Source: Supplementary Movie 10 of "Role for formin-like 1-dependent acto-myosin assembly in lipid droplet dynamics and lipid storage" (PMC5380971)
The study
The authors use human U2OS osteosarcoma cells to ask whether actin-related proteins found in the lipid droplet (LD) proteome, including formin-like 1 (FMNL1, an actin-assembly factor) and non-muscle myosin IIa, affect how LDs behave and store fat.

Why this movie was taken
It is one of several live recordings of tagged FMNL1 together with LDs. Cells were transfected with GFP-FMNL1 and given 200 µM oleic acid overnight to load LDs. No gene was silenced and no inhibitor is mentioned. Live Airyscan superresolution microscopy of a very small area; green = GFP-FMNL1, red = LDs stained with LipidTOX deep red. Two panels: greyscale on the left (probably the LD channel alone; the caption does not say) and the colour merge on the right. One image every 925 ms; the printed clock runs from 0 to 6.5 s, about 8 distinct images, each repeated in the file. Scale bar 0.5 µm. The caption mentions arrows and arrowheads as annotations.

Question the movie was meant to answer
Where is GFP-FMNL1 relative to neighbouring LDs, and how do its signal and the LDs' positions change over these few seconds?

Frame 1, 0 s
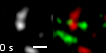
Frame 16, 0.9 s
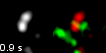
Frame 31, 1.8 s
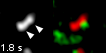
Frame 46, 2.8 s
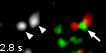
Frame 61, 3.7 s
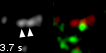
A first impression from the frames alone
The FMNL1 patch is a nearly fixed site that exists before the neighbour arrives, and the neighbour swings onto it. Seen: the patch is present at 0 s beside the compact droplet, before the neighbour touches it. It stays within roughly 0.1 µm of its starting place until 5.6 s. Meanwhile the neighbour swings onto it, parts, touches again and parts. The patch is about as bright at re-contact (3.7 s) as at the first parting (2.8 s), although the authors' arrow marks it only at 2.8, 4.6 and 5.6 s. Inference: FMNL1 may mark a fixed cytoskeletal or membrane site where droplets dock, pivot and are released, rather than a factor recruited to a contact in order to split it. It moves with the neighbour only at 6.5 s, as if then released or engaged. Alternatives are coincidence, or a patch lying at another depth.

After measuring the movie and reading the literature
One lipid droplet swings onto a still patch
In one recorded droplet pair, a spot of the actin-building protein FMNL1 stays almost still for about five seconds while one droplet swings onto it and first parts from its neighbour there; whether the spot is a docking site is untested, and the paper already reports FMNL1 present before droplets separate.

The decisive tests cannot be run on these crops: no many-event comparison of docking with chance, no volume, no actin or ER marker in this cell. The chance tests I could run are mixed. What follows is one droplet pair, one patch and eight images.

What is seen is real. The FMNL1 patch is present at 0 s, about 480 nm from the neighbour droplet's centre, and stays within 34 nm rms of its mean position in seven of seven images to 5.6 s, while the neighbour steps 114-187 nm and comes to lie beside it. This does not depend on smoothing or threshold. At the first parting the lipid signal vanishes where FMNL1 peaks (gap p=0.012 against shifted panels, uncorrected). When the compact droplet later leaves, the patch stays.

Several measurements cut the claim down. At the second wide parting the gap midpoint holds no FMNL1, so the gap lies on the patch in one of two partings, and enrichment around the pair is not significant overall (pooled p=0.14). The patch is only narrowly the slowest of five tracked FMNL1 sites (49 against 52 nm per step). The compact droplet is nearly as still until 4.6 s. The two droplets are already joined at 0 s, with a weaker FMNL1 spot beside their junction. The patch brightens by at least about a quarter after the neighbour arrives, with clipping, so recruitment at contact is not excluded.

Among four other FMNL1 movies, only Movie 8 clearly shows a patch staying put while a droplet moves. Movie 11 is the same cluster later, and its patch lies on a droplet that is itself slow. In Movie 12 FMNL1 is transient, and in Movie 13 it accumulates over minutes. None shows a droplet swinging onto a waiting patch.

The paper already reports the core. FMNL1 precedes nearly all FMNL1-positive dissociations (Fig. 4g), persists through reassociation, and may define dissociation sites. Supplementary Figure 6 prints every image of this movie, and Supplementary Figure 5 counts patches at contacts. The review file debates expression artefacts and re-fusion. I found no statement about patch fixity in what I read. The nearest independent idea is INF2 actin marking division sites and restraining organelle motion.

I read this as a pre-existing, slow FMNL1 focus beside a jostling pair: a small positional detail in one pair. Anchoring and a docking or release role remain inference.

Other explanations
1) Fixed dock/pivot/release hub (about 10%). For: geometry of the first parting (1 event). Against: 1 of 2 partings on the patch; pooled enrichment p=0.14; in Movie 11 only 5 of 15 images have gap green at p<0.05 and the patch (59 nm rms) lies on the left droplet (77 nm rms), with an off-LD patch similar (82 nm; step test p=0.03); brightening at contact.
2) Local recruitment at contacts as main cause (about 15%). For: rise of at least about 25-38% after the neighbour arrives; Movie 13 several-fold rise from about 48 s and about +100% in Fig. 5f; Movie 12 aperture 97, 167, 82, 33. Against: the patch precedes contact here and in Movie 8 is present from the first image.
3) Coincidence, or a patch at another depth (about 15%). For: crowded FMNL1, 1.9 µm crop chosen by the authors, single plane, mostly non-significant shift tests. Against: 2.8 and 4.6 s gaps enriched (p=0.012, 0.015, uncorrected).
4) Overexpression aggregate (about 5% as sole cause). The authors concede that large structures in the earlier movies were probably related to high expression; Movie 10 was added in reply. Not excluded for GFP-FMNL1 here.

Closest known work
PMC5380971 (source, opened): nearest. Same movie; FMNL1 present before dissociation and through reassociation. Left as new: only that this patch stays put while a droplet moves onto it (1 pair; a still patch also in Movie 8).
PMC11245118 (opened, passages): ER-anchored formin INF2 builds actin at ER contacts on mitochondria, endosomes and lysosomes before fission, and its loss makes these organelles move more in U2OS cells. Same idea of formin sites marking division and restraining motion; different formin and organelles.
PMC9368945 (opened, passages): ARP2/3 mediates LD contact with F-actin and MYH9 recruitment in HeLa cells; no fixed patch in the passages read.
PMC8067576 (opened, few passages): LD motility review citing the source; no fixed-site claim in what was returned.
PMC5056443 (abstract only): transient actin cycling on mitochondria.

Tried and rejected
Repeated frames: only the 8 distinct images used. Drift or gain as the cause: rejected, since the neighbour moves while the patch stays and panel green is flat at 12-17. Dependence on smoothing or threshold: rejected. Aligning Movie 11 to Movie 10: not done, no secure landmark and time gap unknown.
Went against the reading or were uninformative: pooled pair enrichment p=0.14; gap at 5.6 s empty, 3.7 s p=0.105, joined images 0-1.8 s p=0.14-0.18; gap green p<0.05 in 2 of 8 (Movie 10), 3 of 4 (Movie 8), 5 of 15 (Movie 11) and 1 of 3 (Movie 12) images, uncorrected and not independent; second-slowest track 52 vs 49 nm (all). Movie 11 patch brightness vs LD-LD distance r=-0.22, patch vs left-droplet steps r=-0.12.

